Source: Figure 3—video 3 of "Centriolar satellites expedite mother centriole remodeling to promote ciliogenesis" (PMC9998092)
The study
The authors made mice lacking PCM1, a protein needed to form centriolar satellites (small membrane-less granules around the centrosome and the base of cilia). They ask what satellites do in animals and in several ciliated cell types, including the multiciliated ependymal cells that line the brain ventricles.

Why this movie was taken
It is part of the high-speed imaging of motile cilia on cultured ependymal cells. The cells were isolated from newborn (P0–P3) mice and made to form cilia by serum withdrawal. This movie shows Pcm1−/− cells 14 days after serum withdrawal; a companion movie shows wild-type cells at the same age. There is one greyscale panel. No stain or fluorescent marker is described, and the exact contrast mode is not stated. The methods give a 60× water-immersion objective and 250 frames per second (4 ms per frame). The printed clock runs from 0 to 396 ms; the file appears to contain repeated frames. Scale bar 5 µm. The round dark objects are not identified by the paper or by labels.

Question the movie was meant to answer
How do the cilia of cultured ependymal cells without PCM1 move, in speed and in relation to one another?

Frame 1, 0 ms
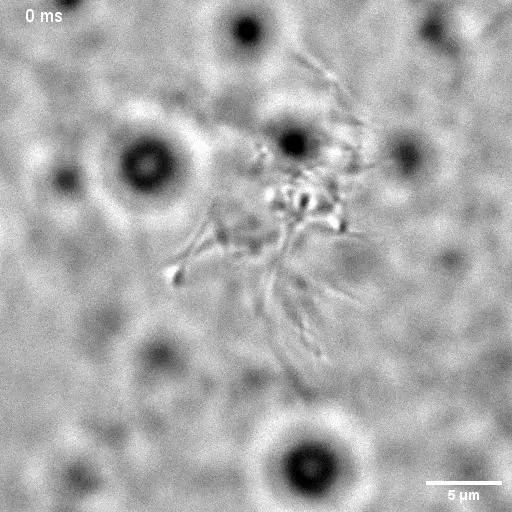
The subject is probably one multiciliated ependymal cell, seen with its tuft of motile cilia spread over its apical surface. Such a cell normally docks dozens of basal bodies at that surface, each growing a cilium whose dynein arms slide microtubule doublets against one another to bend the shaft. In the brain ventricle, aligned basal bodies and the shared fluid make the cilia of a tuft beat in nearly the same direction and in close timing, which drives cerebrospinal fluid. This cell lacks PCM1 and so cannot build normal centriolar satellites, which help supply proteins to centrioles and cilia. The recording asks whether its cilia beat at normal speed and together.

Even without PCM1, the cell has made many cilia by day 14: slender shafts, several roughly 5–10 µm long, fan out from a crowded central region where the bases probably lie. Their orientations diverge, with one group splayed away from the centre, another reaching sideways and a shaft on the opposite side. That could reflect poorly aligned basal bodies, or cilia caught at different beat phases. The compact bright-and-dark spots may be cilia seen end-on or swollen tips. One instant cannot reveal beating, and culture itself can loosen alignment, so the wild-type companion matters.

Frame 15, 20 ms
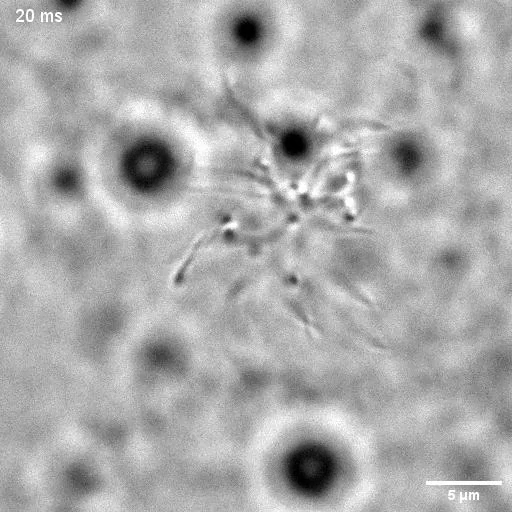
The cilia of this PCM1-deficient cell are motile: within 20 ms several shafts sweep through large angles, so their axonemal dyneins must be working. Beside the central cluster, a group comes into view at 8 ms and reaches sideways most fully near 12–16 ms, and a shaft is pointing up and away at a new angle by 20 ms. The long shafts below the cluster retract from view or shift across, leaving a thinner, more spread fan.

The cilia do not all do this together. At the tuft's edge, two outlying shafts lie side by side at 0–4 ms with a bright second outer end; by 16–20 ms one bent shaft remains, with two compact spots at its inner end. So these cilia also move, although the outer end of the remaining shaft hardly does. Shafts on different sides move along different headings, which fits poor alignment or timing, but 20 ms is probably less than a full beat, so neither frequency nor lasting phase differences can be judged yet.

Most central spots change within milliseconds, which favours cilia crossing the focal plane end-on over swollen tips, while one at the cluster's edge stays nearly in place and may mark a base or proximal segment. The round objects stay put, so they report no flow here.

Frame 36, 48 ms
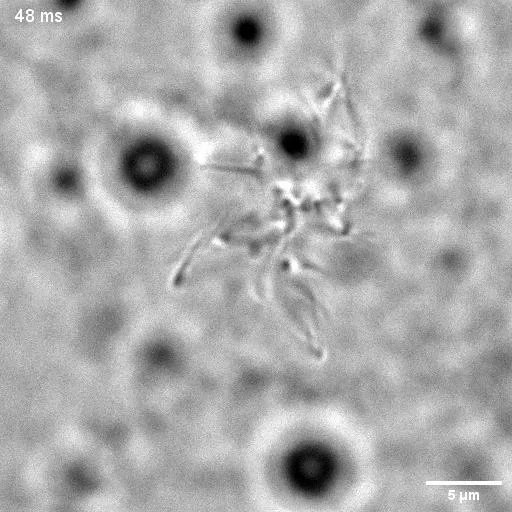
The cilia of this PCM1-deficient cell keep beating, and neighbours now show local coordination without sharing one direction across the tuft. Below the centre, splayed shafts swing inward from about 28 ms and by 44–48 ms form a narrow bundle with tips nearly meeting. On the opposite side, the shaft pointing up and away is lost from view while others arc across, and by 48 ms a group stands extended at a new angle. At that moment a lone shaft still points sideways. Flow generated by close neighbours probably helps couple their strokes, whereas differing basal-body orientations could keep the groups on separate axes; different beat phases remain an alternative.

The outlying cilium, which bent during the first 16 ms, now holds one straight posture from 24 to 48 ms while the upper spot at its inner end lengthens into a streak toward the tuft. It is probably in a slow phase of its beat rather than immotile. Between it and the lower fan, another shaft sweeps through at 28–36 ms. No group has clearly completed a cycle, so frequency remains open.

Several compact spots hold position for 16 ms or more while shafts move, so some are probably ciliary bases or proximal segments seen end-on.

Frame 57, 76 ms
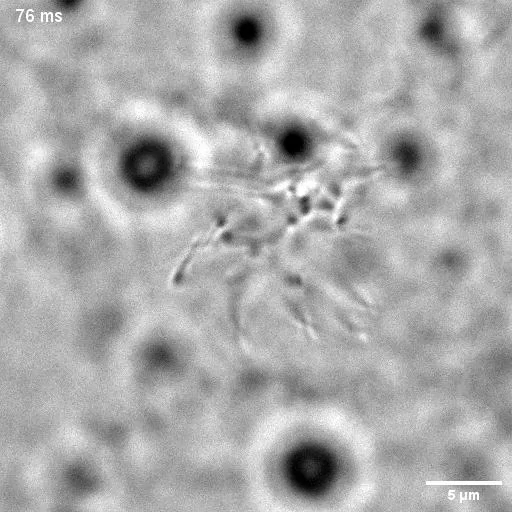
The cilia of this PCM1-deficient cell go into another phase of their strokes, and the grouping below the centre proves transient. The narrow bundle holds until about 52 ms, loosens from 56 ms as a long curved shaft swings through, and by 76 ms is a wide fan with tips spread to both sides. Cilia that meet and part like this may be passing through a normal phase of the beat, or may differ in timing or axis.

Meanwhile the upward group folds down between 56 and 60 ms, leans outward and ends nearly horizontal, while long shafts extend sideways on the opposite flank from 64 ms and are fullest near 68 ms. A similar sideways reach emerged at 8 ms and was fullest near 12 ms. If that marks one cycle of about 56 ms, the rate would be in the high teens of hertz, but I cannot show it is the same cilia.

The outlying cilium kinks by 52 ms and resolves into two shafts side by side from 60 ms. A bright second end appears beside its outer end at 60–68 ms, as it did at 0–8 ms, so two neighbouring cilia are probably repeating their movement at a similar interval.

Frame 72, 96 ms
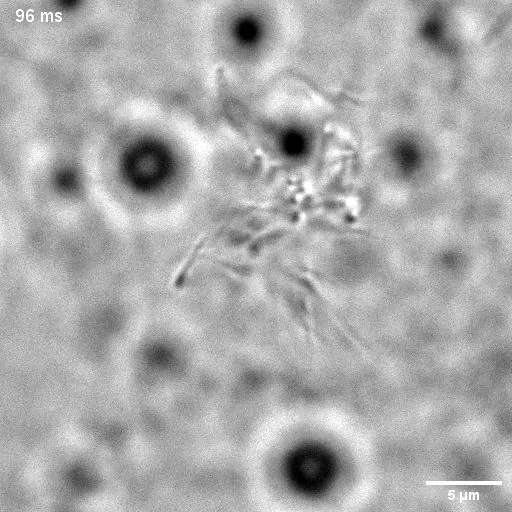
The cilia of this PCM1-deficient cell are starting the beat over, with different groups at different points in it. The sideways shafts seen at 76 ms are gone by about 84 ms. On the opposite flank, shafts swing upward from 80 ms and curve over by 88–92 ms. Below, the long curved shaft fades by 88 ms and the remaining fan partly draws together.

Sideways reaches that were fullest near 12 and 68 ms and faded near 24 and 84 ms suggest a period of about 56–60 ms, or 17–18 Hz. Not every cilium keeps that pace: the shaft that points up and away from the centre at 96 ms has the place and heading of one seen at 20–24 ms, so if it is the same cilium its cycle took about 75 ms. I still cannot follow any cilium through the whole beat.

The two outlying cilia return to one straight shaft with two compact spots at its inner end at 76–80 ms, about 60 ms after the same posture at 20 ms. A shaft crosses between them and the lower fan at 84–92 ms. The outer end stays nearly in place throughout, so it may be a tip held by something, or a base.

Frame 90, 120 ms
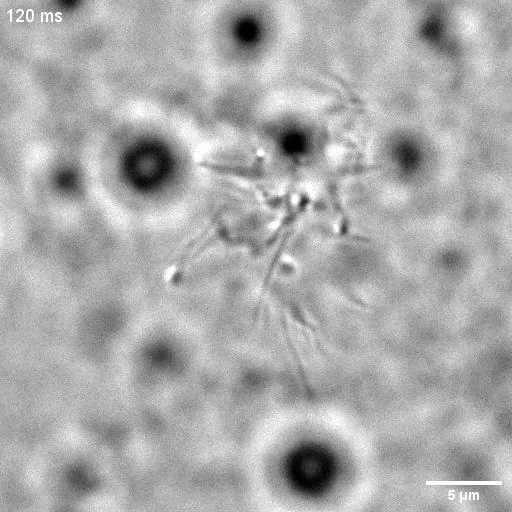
The cilia of this PCM1-deficient cell go through a second comparable beat, which strengthens the case for a regular rhythm. On the opposite flank, raised shafts stand extended at 100–112 ms and fold over at 116–120 ms, about 60 ms after the same sequence at 44–60 ms. The lower fan gathers into a narrow bundle by 104–112 ms and splays again from 116 ms as long straight shafts extend, also about 60 ms after its previous loosening. Both suggest about 16–17 Hz, still without matched individual cilia, and the groups probably keep a similar tempo on different axes.

Beside the cluster, the shaft pointing up and away fades by 104 ms. A lone sideways shaft appears at 108 ms, where one lay at 40–52 ms, and only at 120 ms do near-parallel shafts begin to join it. That lone cilium therefore leads its neighbours, as it did before, but by less: its two appearances are about 70 ms apart.

The outlying cilium's inner part curves, and it shows as two shafts at 120 ms with the bright second end back, about 60 ms after 60–68 ms. Two cilia beating side by side explain this better than one.

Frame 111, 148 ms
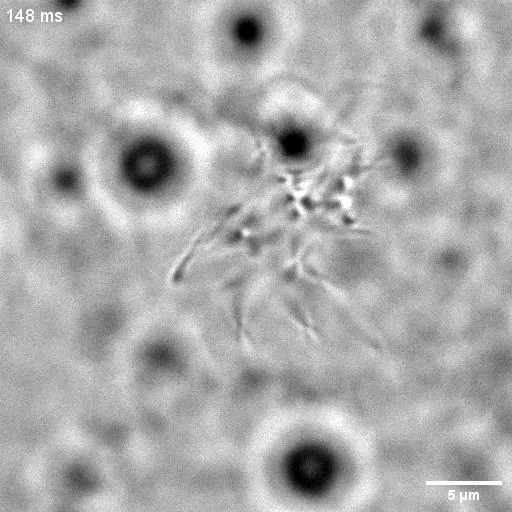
The cilia of this PCM1-deficient cell pass through another phase of their beat, and neighbours move closely together within one group. The sideways reach recruits several nearly parallel shafts at 124–132 ms, fades by 140 ms and is gone at 148 ms. It is fullest about 56–60 ms after the reach near 68 ms, so this group beats at about 17–18 Hz. The shared heading and timing suggest locally aligned bases or flow coupling survive without PCM1.

Below the centre, the long straight shaft becomes S-shaped at 124–132 ms, then leaves view; a dynein-driven bend travelling along the axoneme would look like this, though two overlapping shafts could too. Its neighbours slant outward together by 136–140 ms but are widely spread at 148 ms. On the opposite flank, shafts extend outward, with one far from the centre at 140 ms. The groups thus still beat on different axes.

The central spots multiply as the sideways shafts vanish, probably proximal segments tilting upright. The outlying pair kinks at 132 ms as its bright second end disappears, then shows a single straight shaft with two spots at its inner end by 140 ms, again about 60 ms after the same posture.

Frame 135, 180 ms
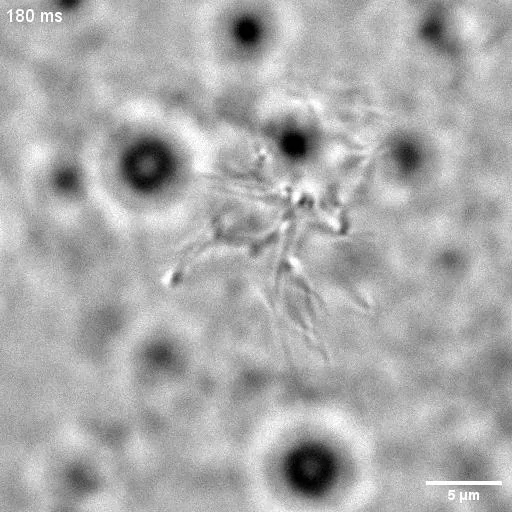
The cilia of this PCM1-deficient cell run through a third comparable beat, with the groups following one another in the same order as before. On the upper flank, shafts rise from 156 ms and stand extended on both sides at 160–164 ms. Those on one side then arch over together by 172 ms and are largely out of view at 180 ms. As they fold, the central spots form an arc, and by 176–180 ms several near-parallel shafts reach sideways from that place. This supports reading many spots as cilia seen nearly end-on before they tilt into the focal plane.

Below, the fan narrows from 156 to 172 ms and then splays again. Sideways reaches have now emerged near 8, 64, 120 and 176 ms, about 56 ms apart or close to 18 Hz, so dynein-driven bending looks sustained. Timing is not uniform, however: the shaft that crosses between the outlying pair and the lower fan returns at 160 ms, about 72 ms after it crossed at 88 ms.

The outlying pair kinks along its inner part by 172–176 ms and the bright second end returns at 180 ms, about 60 ms after the last, so these cilia keep a rhythm of their own.

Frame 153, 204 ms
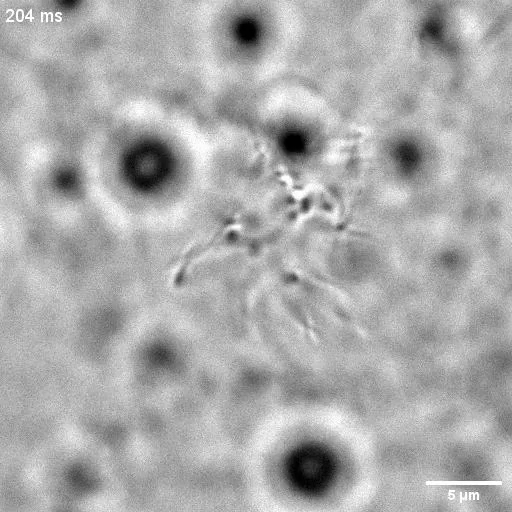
The cilia of this PCM1-deficient cell complete another sideways reach and start the next phase, still moving in groups. The near-parallel sideways shafts are longest at 184–188 ms, swing upward together at 192–196 ms and leave focus by 200 ms. A row of spots replaces them, further evidence that these are proximal segments tilting upright. Counting from the reach at 124–132 ms, one cycle takes about 56–60 ms, or roughly 17–18 Hz.

Below the centre, a long straight shaft stretches out at 184–188 ms, curves at 192 ms and then vanishes, much as one did about 65 ms earlier, while its neighbours slant outward. On the opposite flank, extended shafts fold inward from 192 ms. Dynein-driven bending thus looks sustained without PCM1, on differing axes.

The outlying pair shows two outer ends at 184–188 ms. The farther one, about 1 µm beyond the other, is lost by 196 ms, and by 204 ms two spots mark the inner end; the nearer outer end moves only about 0.3 µm. One cilium therefore swings out of view while the other keeps its end nearly in place.

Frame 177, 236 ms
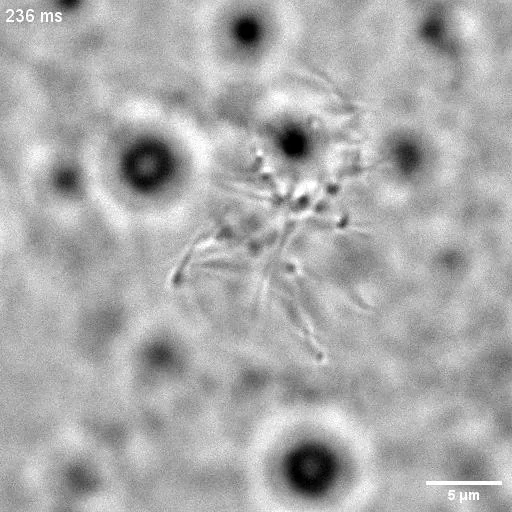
The cilia of this PCM1-deficient cell complete a fourth comparable beat, with the groups again in roughly the same order. On the upper flank, shafts rise from 212 ms, stand extended on both sides of the cluster by 224–228 ms, then arch or leave view as near-parallel shafts reach sideways at 236 ms. The previous sideways reach began near 176 ms, so this cycle took about 60 ms, or 16–17 Hz. Below, the shafts draw together by 228–236 ms, with long shafts beside the bundle, about 60 ms after the gathering at 172 ms. Dynein activity thus appears sustained without PCM1, with groups sharing a similar tempo but not a direction, perhaps because their basal bodies are oriented differently.

The shaft between the outlying pair and the lower fan crosses again at 232–236 ms, about 75 ms after it did so at 160 ms, so it keeps a slower beat than the groups. One sideways shaft ends at a compact spot at 236 ms, supporting the proximal-segment reading.

The outlying pair straightens by 220–228 ms, then kinks again at 236 ms, about one beat after its previous kink. Its visible outer end barely moves, so a tethered tip and an anchored base both remain possible.

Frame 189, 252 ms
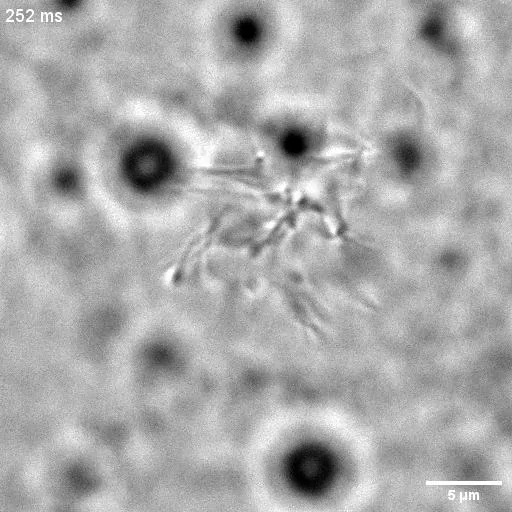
The cilia of this PCM1-deficient cell carry the fifth sideways reach to full extension. The near-parallel shafts lengthen from 240 ms, are longest at about 244–248 ms and are still out at 252 ms, whereas last cycle they had swung upward by the matching moment. The period therefore probably varies a little, around 16–18 Hz. Below the centre, the long straight shaft extends at 240–244 ms and is lost by 252 ms, about 56–60 ms after its counterpart, while the fan beside it shortens. On the opposite flank, the arched shafts fade and others point outward by 248–252 ms, so groups still keep a similar tempo on separate axes.

By 248–252 ms some central spots merge into dark lines, and one sideways shaft meets a persistent spot, as expected if spots are proximal segments tilting into the focal plane.

The bright second end of the outlying pair appears for the fifth time at 244–252 ms, about 64 ms after 180–188 ms, and the shaft looks doubled over several frames, favouring two neighbouring cilia that tilt rhythmically.

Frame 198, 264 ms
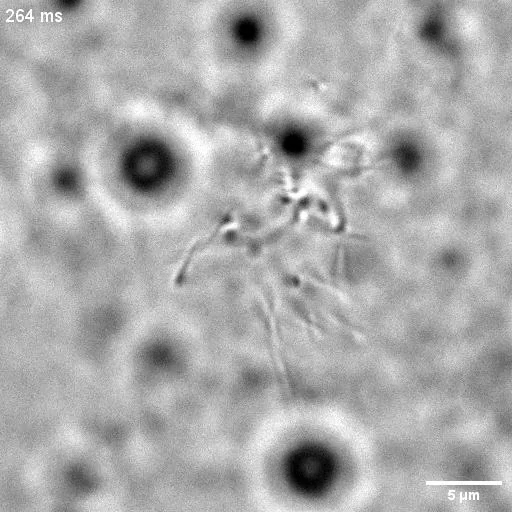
The sideways cilia of this PCM1-deficient cell leave their full reach and enter the next phase of the beat. Their shafts shorten at 256 ms, slant upward at 260 ms and are gone by 264 ms, when a short row of spots extends from the centre, as at 200 ms. This return comes about 60–64 ms after the last one, or roughly 16 Hz, so dynein-driven bending continues at a slightly variable tempo.

Below, the gathered fan spreads from 260 ms, and a long shaft stretches away from the centre at 264 ms. It follows the previous long shaft by only about 20 ms, so it is probably another cilium or the opposite stroke of the same one. On the opposite flank, outstretched shafts give way to a curved loop.

The outlying pair resolves into one curved shaft whose outer end dims, while two spots form at its inner end, repeating the change at 188–204 ms. This favours bases at the inner end and a tip outside, though neither is proven.

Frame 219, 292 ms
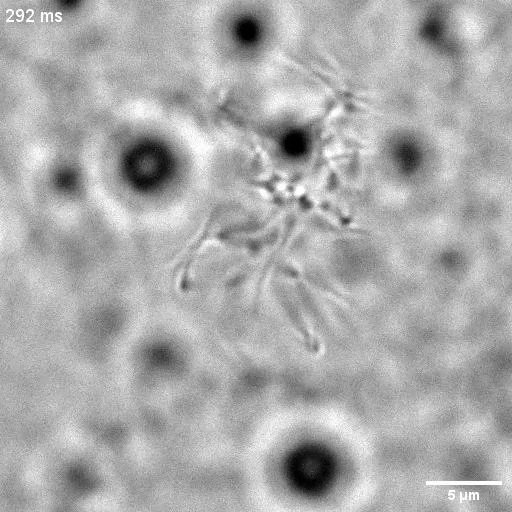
The cilia of this PCM1-deficient cell rebuild the extended stage of the beat. On the upper flank, shafts point outward from 268 ms, climb through 276–284 ms and by 292 ms stand out on both sides of the cluster. The same posture came at 164 and 224–228 ms, so the cycle is now about 64 ms, near 16 Hz. Below, the long shaft stays nearly straight to 276 ms, becomes strongly curved at 280–284 ms and is lost by 292 ms, probably as a dynein-driven bend grows along it. Its neighbours then gather into a narrow bundle, about 60 ms after their last gathering. The groups thus share a similar tempo on different axes. Several lower shafts radiate from one spot that lasts from 264 to about 280 ms and may mark proximal segments or a bend shared by their shafts.

One spot near the inner end of the outlying pair lengthens into a shaft-like streak by 276–280 ms, as if a cilium tilts into focus there. The pair then kinks and looks doubled again at 292 ms, one beat after 236 ms, and its outer end, steady until about 280 ms, has shifted about half a micrometre. A base fixed in the cell should not move like that, so a loosely held tip is now more likely.

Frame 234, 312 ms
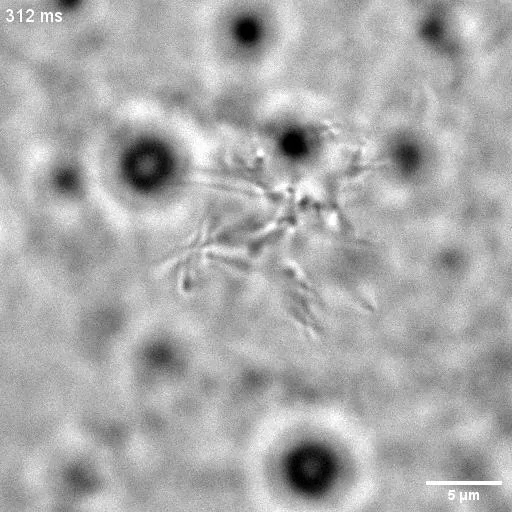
The sideways cilia of this PCM1-deficient cell make a sixth reach, so their dynein-driven beat remains regular. Two near-parallel shafts emerge at 296 ms, lengthen together through 300 ms, are longest at 304–308 ms and start to fade at 312 ms. Full reaches at about 184–188, 244–248 and now 304–308 ms give a period near 60 ms, or 16–17 Hz. On the upper flank, extended shafts fade by 304 ms and others point outward by 312 ms, so this group changes phase while its neighbours reach out, again on a different axis.

Below the centre, the lower bundle breaks up as a compact spot appears at 296 ms, persists to 308 ms and becomes a streak by 312 ms, probably an upright cilium tilting into the focal plane. Beside it, the slower shaft crosses toward the outlying pair at 304 ms, about 68 ms after its last crossing.

The outlying pair now separates into two crossing shafts: one keeps its slightly displaced end nearly still while the other swings outward, its bright end about 1.5 µm or more away at 304–308 ms. So the rhythmic bright end belongs to a second, beating cilium.

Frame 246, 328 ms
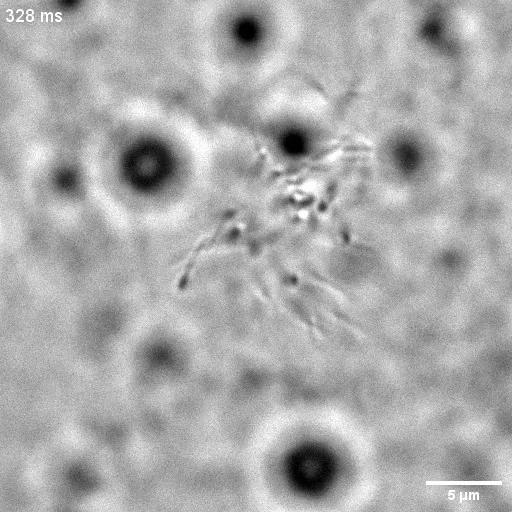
The sideways cilia of this PCM1-deficient cell finish their sixth reach and enter the next phase of the beat. Their shafts slant upward and shorten at 316 ms, and by 324 ms a diagonal row of spots replaces them, as at 264 ms, so the cycle is again about 60 ms, or 16–17 Hz. One shaft in that flank still points sideways at 320 ms, lagging the rest, in the place of the lone shaft that led the group at 44 and 112 ms. On the opposite flank, outward-pointing shafts multiply and lengthen through 324–328 ms, as a similar group did near 268 ms. Below, the fan widens again, also one beat after 260 ms. Dynein-driven bending thus keeps a similar tempo on different axes.

Between the outlying cilia and the lower fan, one shaft shrinks to a spot at 320 ms and becomes a streak with a new heading by 324–328 ms. This is probably a single cilium swinging through upright, the best support so far for end-on spots.

The crossing outlying shafts close up by 320 ms, and two spots form at their inner end, about 60 ms after 264 ms. The remaining outer end, displaced since about 288 ms, begins to move back by 328 ms.

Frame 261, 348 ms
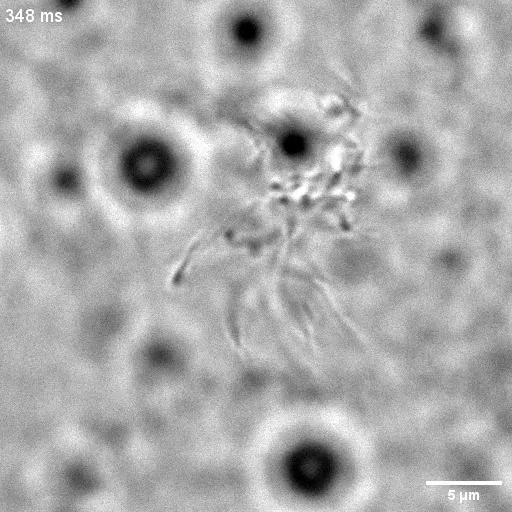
The cilia of this PCM1-deficient cell pass from outward reach into the raised stage again. On the upper flank, a cluster of shafts radiates upward at 332–340 ms and shortens into compact spots by 348 ms, while the outward shafts beside it vanish from 340 ms. A similar climb came at 276–284 ms, so the cycle stays near 60 ms. Rows of spots multiply at the centre from 340 ms, probably as many shafts tilt upright at once before the next sideways reach.

Below, one long straight shaft extends at 336–340 ms and is largely lost by 348 ms, while a neighbour stays strongly curved, so dynein-driven bends differ even within this group. The lower compact spot present since 328 ms disappears by 344 ms as shafts become traceable toward the centre, about one beat after the same change at 280–288 ms, so it is more likely a mid-shaft bend than a set of proximal segments.

The outlying cilium's outer end is back at its usual place by 336 ms. At 336–340 ms a shaft runs from the pair almost to the central cluster, so one of these cilia may be longer, and rooted closer to the tuft, than I assumed; overlap of two shafts is the alternative.

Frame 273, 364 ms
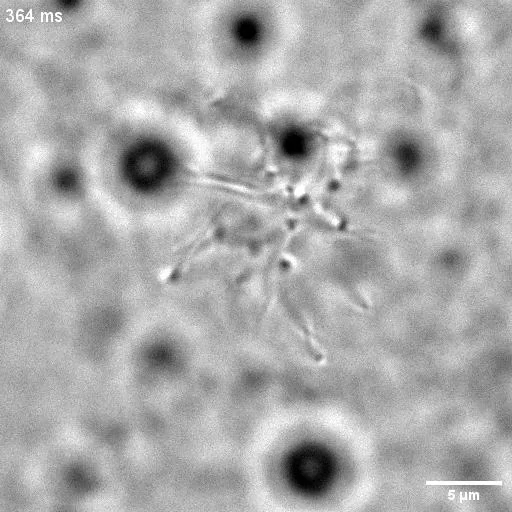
The sideways cilia of this PCM1-deficient cell begin a seventh reach, again on schedule. Near-parallel shafts emerge at 356 ms, lengthen through 360 ms and extend several micrometres by 364 ms, about 60 ms after the previous emergence, so the dynein-driven beat holds near 16–17 Hz. The crowded central spots thin out as they appear, as expected if upright cilia are tilting into the focal plane. On the upper flank, shafts extended at 352–356 ms fade or curl over, again out of step in direction.

Below, the broad fan collapses: one slanted shaft keeps nearly the same tip from 356 to 364 ms, probably a slow or turning phase, while its neighbours shorten or leave focus. A compact spot sharpens beside them, one beat after 296–308 ms, so it recurs with the rhythm, whether an upright cilium or a bend seen end-on.

The outlying pair separates by 364 ms, with a second bright end beside the stationary one, also one beat after its last separation. This supports a second cilium beating at the shared tempo.

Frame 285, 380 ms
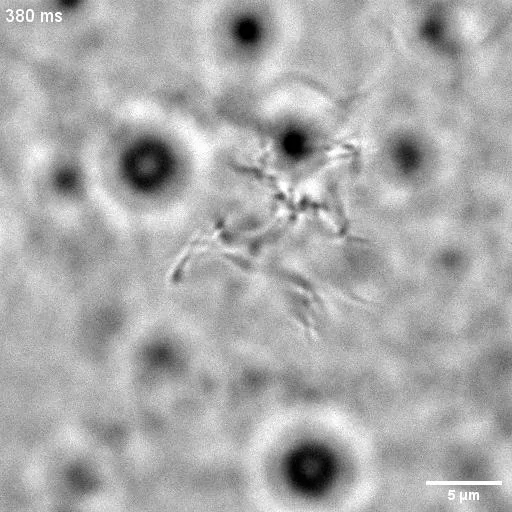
The sideways cilia of this PCM1-deficient cell complete their seventh reach and swing on, so the dynein-driven beat holds its tempo. Their near-parallel shafts are longest at about 364–368 ms, fade through 372 ms and shorten and slant by 376 ms. By 380 ms a diagonal row of spots and a short streak replace them, 56–60 ms after the last such row, or about 17 Hz. On the opposite flank, shafts bend over and converge at a hooked end, a different posture at the same moment.

Below, the slanted shaft bends from 372 ms as the recurring spot fades, gone by 376 ms. By 380 ms its neighbours sweep into curved, more sideways shafts, so this group moves together on another axis.

The outlying pair's second bright end vanishes by 376 ms, and two spots return at its inner end, one beat after 320 ms. A curved shaft also reaches from the central cluster toward the pair at 372–380 ms, modest support for rooting near the tuft, though overlap remains possible.

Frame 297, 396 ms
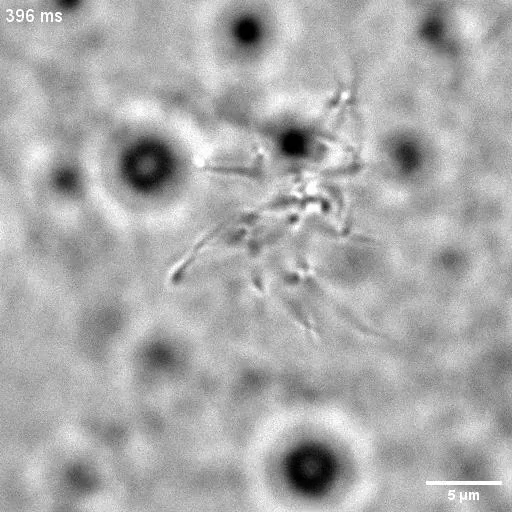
The cilia of this PCM1-deficient cell are still beating as the recording ends. On the upper flank, raised shafts reappear at 388–396 ms. Below, near-parallel shafts slant outward at 384–388 ms before one long shaft extends at 392–396 ms. Both postures return about 56 ms after their counterparts, near 17–18 Hz. Beside the centre, a lone shaft lengthens sideways from 384 ms, well before the next group reach is due. The shaft in that place also led its group at 44 and 112 ms but lagged it near 316 ms, so it is probably one cilium with a period near 70 ms, slipping against faster neighbours. The shaft between the outlying pair and the lower fan shrinks to a spot at 392 ms, about 72 ms after doing so before, so it too runs slow.

The outlying cilium straightens from 388 ms and by 396 ms runs almost to the central cluster, as at 336–340 ms. This recurrence strengthens the case for rooting near the tuft, with overlap still possible.

Dynein-driven beating therefore persists without PCM1, with neighbours locally coordinated on differing axes. The wild-type companion cell at the same age beats far faster, about 44 Hz, with most shafts sweeping back and forth along one axis, so this cell is both slower and less aligned; one cell of each kind cannot show how general that is.

